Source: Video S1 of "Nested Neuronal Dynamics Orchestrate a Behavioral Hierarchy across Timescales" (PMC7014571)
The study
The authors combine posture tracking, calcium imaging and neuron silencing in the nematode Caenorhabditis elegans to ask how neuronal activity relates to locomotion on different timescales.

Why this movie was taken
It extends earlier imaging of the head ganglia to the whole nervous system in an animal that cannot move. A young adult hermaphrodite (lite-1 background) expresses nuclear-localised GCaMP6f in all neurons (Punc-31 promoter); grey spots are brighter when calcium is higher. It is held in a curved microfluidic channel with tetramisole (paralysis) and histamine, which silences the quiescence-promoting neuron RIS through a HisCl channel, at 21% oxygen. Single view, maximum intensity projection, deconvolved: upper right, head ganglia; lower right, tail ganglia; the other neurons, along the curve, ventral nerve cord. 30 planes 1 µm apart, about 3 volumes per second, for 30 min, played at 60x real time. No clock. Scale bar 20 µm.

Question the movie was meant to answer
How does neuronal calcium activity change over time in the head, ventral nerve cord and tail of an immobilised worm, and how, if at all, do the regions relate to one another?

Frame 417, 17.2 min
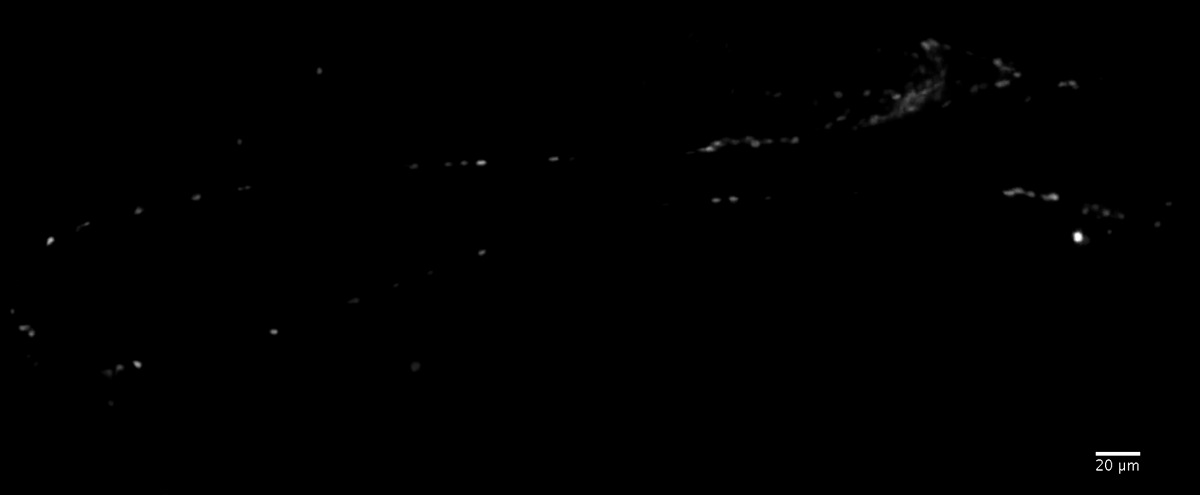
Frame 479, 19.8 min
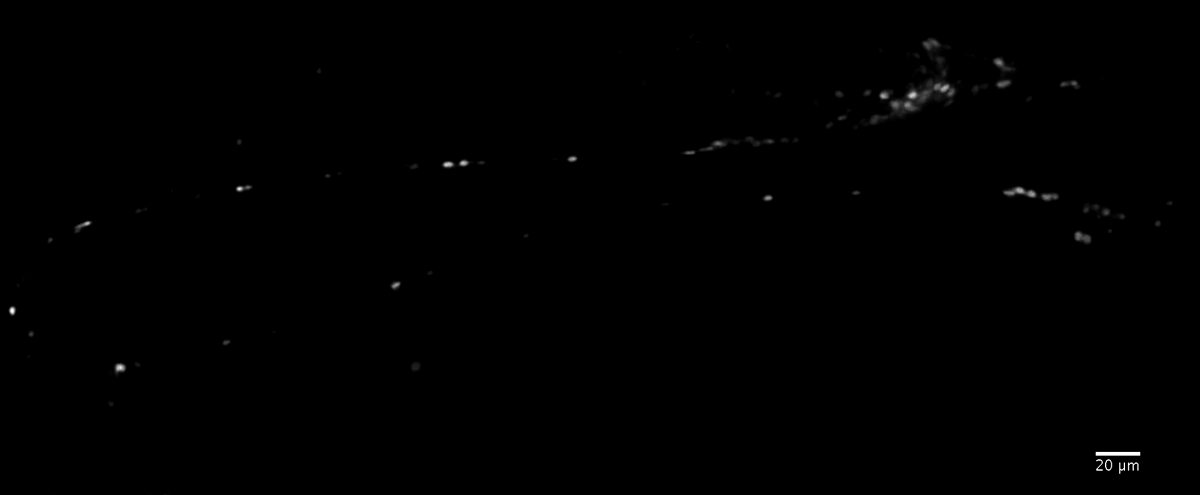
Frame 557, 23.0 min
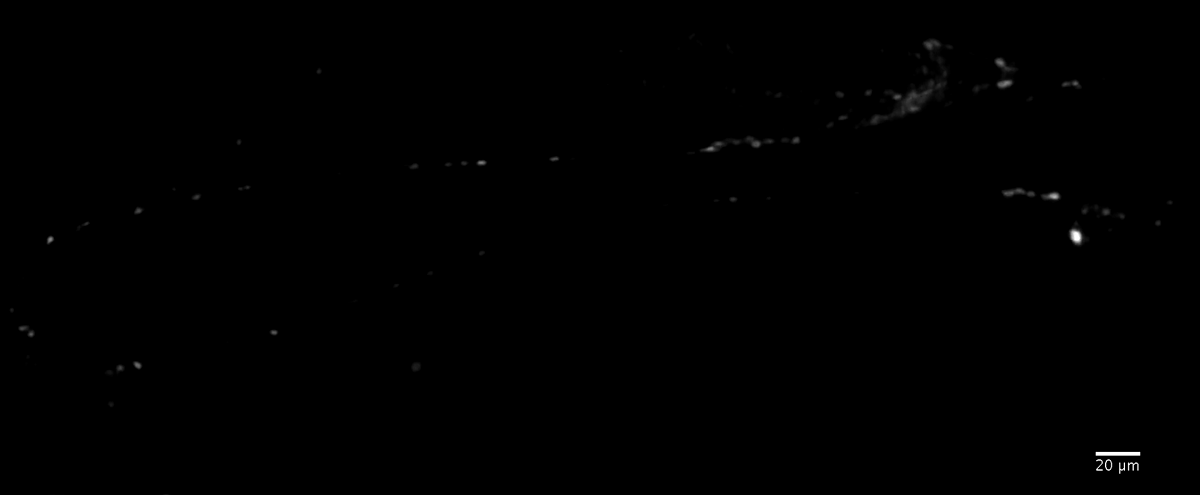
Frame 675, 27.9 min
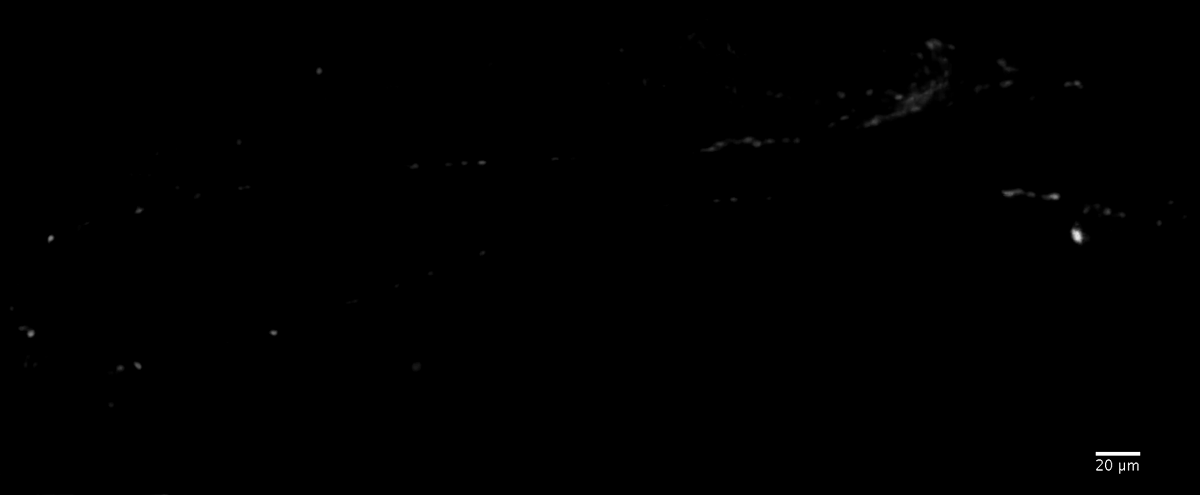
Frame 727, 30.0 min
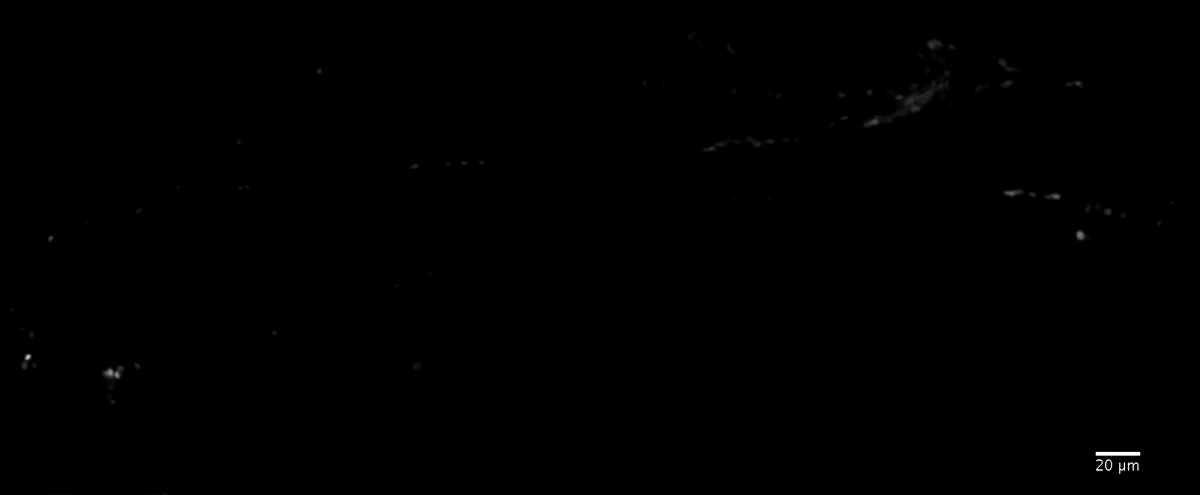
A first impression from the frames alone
Local mid-body burst near 29.9 min without the body-wide command, preceded by weak flickers in opposing dwells. Seen: two groups roughly 40 µm apart brighten within 5-10 s while the head row and most of the cord stay quiet. Faint flickers near one of these places appear at 18.0, 18.8, 26.6, 27.4 and 27.9 min, all in the opposing state. Established: HSN, the vulval VC neurons and uv1 cells are active around egg laying, and tetramisole-type drugs stimulate vulval muscle. Inference: the vulval circuit may become active on its own slow clock and be permitted mainly in one command state. If egg-laying activity favours forward movement here, this would weakly support the opposing state being forward. Cell identities are unknown and there is one large event.

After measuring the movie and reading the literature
Egg-laying cells probably fired once in paralysed worm
Once, near the end of one worm's recording, two small cell clusters either side of the worm's midpoint flash together while four nearby nuclei are tugged inwards, which looks like the egg-laying circuit firing while the nervous system was in its 'go forward' state, a pairing already published for the HSN egg-laying neuron.

What is missing comes first: the cells are unlabelled, no egg can be seen, sampling is 5 s, and there is one event in one worm. Cause and gating are therefore untested.

The burst itself is real. At frame 723 a column of cells at the midbody bend begins to glow; by 725 a second cluster about 40 µm away is equally bright. The left cluster rises about 81 robust SD, against 12 for its largest earlier flicker. It is the only large joint event in 381 frames. A whole-field map shows only these two large objects and two faint head spots. There are no duplicated frames, the peak is unsaturated, and neighbouring nuclei do not brighten as a group.

A new measurement favours the vulva. At the peak, 4 of 4 nearby nuclei move towards the midpoint, 0.6-1.0 pixel each, while farther nuclei average 0.07. All four moving this much occurs in 0 of 254 earlier frames. The mean alone is less clean: 5 of 254 exceed it, probably through centroid errors. The midpoint lies at about 51% of body length. Cells on and off the cord, with a local pull, fit VC4/VC5 and uv1, whose deformation and calcium transients at vulval twitches and egg laying are published (PMC5142809). The identities are inference. Tetramisole may have triggered the muscle; levamisole stimulates egg laying.

The state is forward: the movie's switches align with Figure 2B, whose last dwell is scored forward. But about 65% of later frames are forward-like, so one event there says nothing about gating. The claim of flickers confined to that state fails: 16 left peaks in 171 forward-like frames and 7 in 156 reverse-like; later event excess gives p=0.10-0.43, although an uncorrected variability measure at one spot is higher in forward. Left and right flickers are uncoupled, and 15 earlier flicker frames show no comparable pull, so they are not shown to be precursors.

The passages and figures examined do not name this event (Figures 2, 3, S2, S3). Figure 2B very probably plots it, in unlabelled rows that darken at about 18.9 min, where frame 723 maps.

The general idea is published: in 8 immobilised worms, HSN peaks favoured the forward, RIB-high state (PMC10081309). What remains new is one unlabelled example showing both clusters and the local pull in a body-wide recording. The other movie opened cannot test it. This is a new case of a known kind, of modest interest.

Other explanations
1. Drug-driven muscle twitch that secondarily activates VC/uv1. For: levamisole immobilises while stimulating egg laying (PMC12714348); inward pull. Against: drug present throughout, one large event. A version of the main explanation, about 40% as trigger; cause untested.
2. Ordinary A/B/D motor neurons. For: some spots lie on the cord. Against: off-cord nuclei, isolated event, state-locked neighbours unchanged. About 9%.
3. Movement or focus alone. For: nuclei do move. Against: the clean shifts are about 1 px (0.5 µm) in a 30-µm projection, ROI means rise more than tenfold, neighbours do not brighten as a group. About 4%.
4. Other midbody tissue, or damage late in a bleaching recording. Against: spots were faintly visible earlier and decay within about 40-50 s. About 9%.
5. Slow clock permitted by command state (first reader). For: published forward bias of HSN peaks (PMC10081309). Against here: flickers in both states, p=0.10-0.43 for event excess, 1 large event with 65% chance of forward. Clock and gating untested by this movie.

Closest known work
Nearest: PMC10081309 (opened, passages). In immobilised worms, HSN calcium peaks occur more often while RIB is high (forward); 8 animals, p<0.05. Same: paralysed worm, egg-laying circuit, fictive forward state. Differs: labelled HSN and RIB, bead immobilisation, many peaks. Left as new here: one unlabelled example with both midbody clusters and local inward pull inside a body-wide recording.
PMC5142809 (opened, passages): HSN, VC, muscle and uv1 transients around egg laying, with VC deformation. Differs: moving animals, one cell type at a time.
PMC12714348 (opened in full): egg laying imaged in levamisole-immobilised, serotonin-treated worms; no calcium or command state.
PMC7347390 (abstract only): dopamine couples motor programs across states.

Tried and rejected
Duplicate or spliced frames (none). Global brightening (two faint head spots only). Focus change (neighbours do not brighten as a group). Coupling of left and right weak flickers (absent; at the loosest threshold only frames 357 and 569 coincide before the event). Flickers confined to forward (not supported). Earlier flickers as small twitches (no comparable inward pull at 15 frames). Mean inward movement alone as unique to the event (5 of 254 earlier frames exceed it); the all-four criterion is unique. The jump at (111,403) discarded as biased. Replication in Video S2 (not possible). Automatic scale-bar reading failed; read by eye as about 45 px for 20 µm.

